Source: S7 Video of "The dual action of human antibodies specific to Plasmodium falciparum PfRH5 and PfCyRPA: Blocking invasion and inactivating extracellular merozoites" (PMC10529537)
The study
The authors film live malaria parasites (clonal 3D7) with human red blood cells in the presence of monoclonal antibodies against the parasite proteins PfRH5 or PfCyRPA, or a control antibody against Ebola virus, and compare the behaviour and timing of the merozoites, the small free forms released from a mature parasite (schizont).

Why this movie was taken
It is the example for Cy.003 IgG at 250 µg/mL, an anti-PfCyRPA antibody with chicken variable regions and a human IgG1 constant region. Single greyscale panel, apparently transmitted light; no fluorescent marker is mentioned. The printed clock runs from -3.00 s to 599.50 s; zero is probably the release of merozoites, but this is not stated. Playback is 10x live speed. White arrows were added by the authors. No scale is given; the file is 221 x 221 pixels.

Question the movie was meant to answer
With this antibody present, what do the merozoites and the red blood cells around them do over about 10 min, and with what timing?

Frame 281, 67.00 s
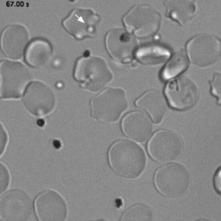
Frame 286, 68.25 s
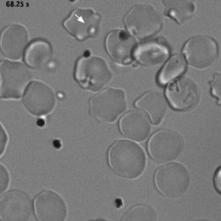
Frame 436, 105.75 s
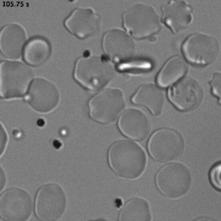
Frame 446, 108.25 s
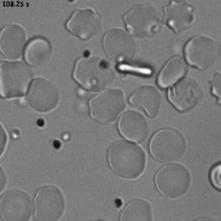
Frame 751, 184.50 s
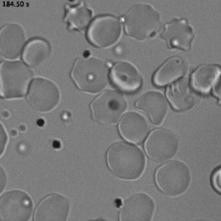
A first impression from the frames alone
Free merozoites also turn from bright to grey, so the optical sign used for entry is not specific. Seen: free merozoites at far left lose their brightness and become fixed grey bodies by about 91-185 s, with no red cell around them. Others do the same beside haemozoin later. The same bright-to-dark change is used to call entry, and its reverse to call regression. Inference: much of the contrast may report height above the coverslip or parasite state rather than being internal. This affects the dark spots in the formerly edge-on and top-centre cells, the dimming left-of-centre bead and, less strongly, the arrowed cell.

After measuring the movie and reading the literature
Settling merozoites turn from bright to grey
In two films of malaria parasites, free merozoites look bright while drifting and grey once they stop, probably because they have sunk to a different height under the microscope, so turning grey does not by itself show that a parasite has entered a red cell.

Limits first. There is no z-stack and no outside-only stain, so height and internal position cannot be tested directly. What follows is from two films, S7 and S1; a count in S10 failed.

What is seen. In S7, 3 of 3 bodies at far left lie grey and still with no red cell around them, from about 91, 115 and 138 s to the end. The first lost its bright core, +75 to +12, within 1.25 s; the third was not followed from its bright phase. In S1, under control antibody, 7 free bodies went grey and 0 of 7 became bright again; in 6 of 7 a bright bead was close by just before. Thus the change needs no anti-CyRPA antibody. In S7, 2 episodes in drifting bodies reversed, one clearly bright, grey, bright within about 20 s.

Why, as inference. The best account is height: a small refractile cell changes from bright to dark through focus. Bright beads in S1 are mobile and grey ones static. At the three largest joint jumps, centre and pale rim moved oppositely in 24 of 24 readings of eight chosen bodies, with pigment nearly unchanged. Without hand-picking, 7 of 7 free bodies darkened at 393 s and 3 red-cell rim points did not. A small focus shift would do this; a brightness change would not. Against it: no jump restored brightness, fast fluctuations in S7 were uncorrelated, and one S1 position darkened slowly. Spinning is the main rival for the reversals: the paper's extracellular Cy.003 spinning onsets centre near 300 s. I put height at 78%.

What it means for entry. Greyness alone does not show a parasite is inside. The wider charge, that this sign is used to call entry, is not supported: text and Fig 1 describe passage from outside to inside, with deformation and echinocytosis as separate stages, and I found no brightness criterion. The arrowed bead faded from +66 at 69.5 s to about +6 at 81 s, after marked deformation. I first thought this slow fade might separate entry from settling, but it is one event and a slow free case exists, so I drop that claim. Two dark spots inside cells are deeper than free bodies and did not darken at the 547 s jump; those cells moved, so their location stays undecided.

In print. All figures that show this experiment were opened. S3 Fig B shows round extracellular merozoites, some grey, that keep GFP and DNA stain, against lysis. Neither the source text read nor the passages of the imaging-method paper, PMC4344246, discuss the change. It is ordinary optics: a scoring caution, not new biology.

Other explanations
1) Rotation or spinning of an ovoid merozoite, 12% as main cause. For: tumbling, two-toned images; S4 Fig A plots 5 extracellular Cy.003 spinning onsets, roughly 50-740 s, median near 300 s, the time of the first reversal. Against: fixed bodies stay grey and share field-wide jumps.
2) Parasite state change, 7%. For: the grey state lasts in 3 of 3 (S7) and 7 of 7 (S1). Against: most greying in S1 is at 18-62 s under control IgG, where Fig 4A shows pseudopods in about 10% of extracellular merozoites; S7 bodies stay round.
3) Lysis, 2%. Against: S3 Fig B, round no-IgG extracellular merozoites, some grey, keep GFP and DNA stain.
4) Flicker or scaling, 1%. Flash frames exist but shift the whole field for one decoded frame; pigment does not follow the contrast jumps.
5) Grey means internal: refuted as sufficient by the free bodies. But two dark spots in cells are deeper (centre -39 to -43 and -50, against -30 and -35 for two free bodies), and at 547 s they did not darken as free bodies did (-31.6 to -30.2; -38.4 to -34.3). These cells moved, so I cannot say whether this is a true difference; it weakens the reader's extension to those spots.

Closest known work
Nearest: PMC10529537 (source; opened). Same: S1 Video and S3 Fig B show free grey merozoites. Different: not discussed. PMC4344246 (Weiss 2015; opened by passages): the imaging method cited, settled monolayer, brightfield at 4 fps; says apical end not discernible in brightfield; passages returned do not treat focus contrast. PMC3515438 (P. yoelii; opened by passages): DIC with focus lock, measures shape. PMC8206130 (4D light-sheet; opened by passages): z-stacks about every second, the data type that would decide. Contrast reversal through focus is general optics knowledge, not looked up. Left as new: only that these particular films show it and it limits scoring by greyness.

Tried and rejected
Fast correlation among the three S7 bodies was nil (0.09, 0.02, -0.03), as with a red-cell rim measure. In S1, eight hand-picked bodies correlated at 0.57, but the automatic set of ten gave 0.09, because it held three rim points and an early window; so I rely on the joint jump, not on correlation. An automatic bright/grey counter undercounted against the eye. The S10 seed run crashed and its seeds were mostly not isolated, so no count is claimed. The first arrowed-bead tracker jumped to the printed arrow; a fixed window was used. After fading, the arrowed window minimum stays at -13 to -23, which the surrounding folds also give, so a definite internal grey spot was not measured. The idea that slow fading separates entry from settling was dropped: one entry event, and a slow free case exists in S1. Searches found no paper on the effect.

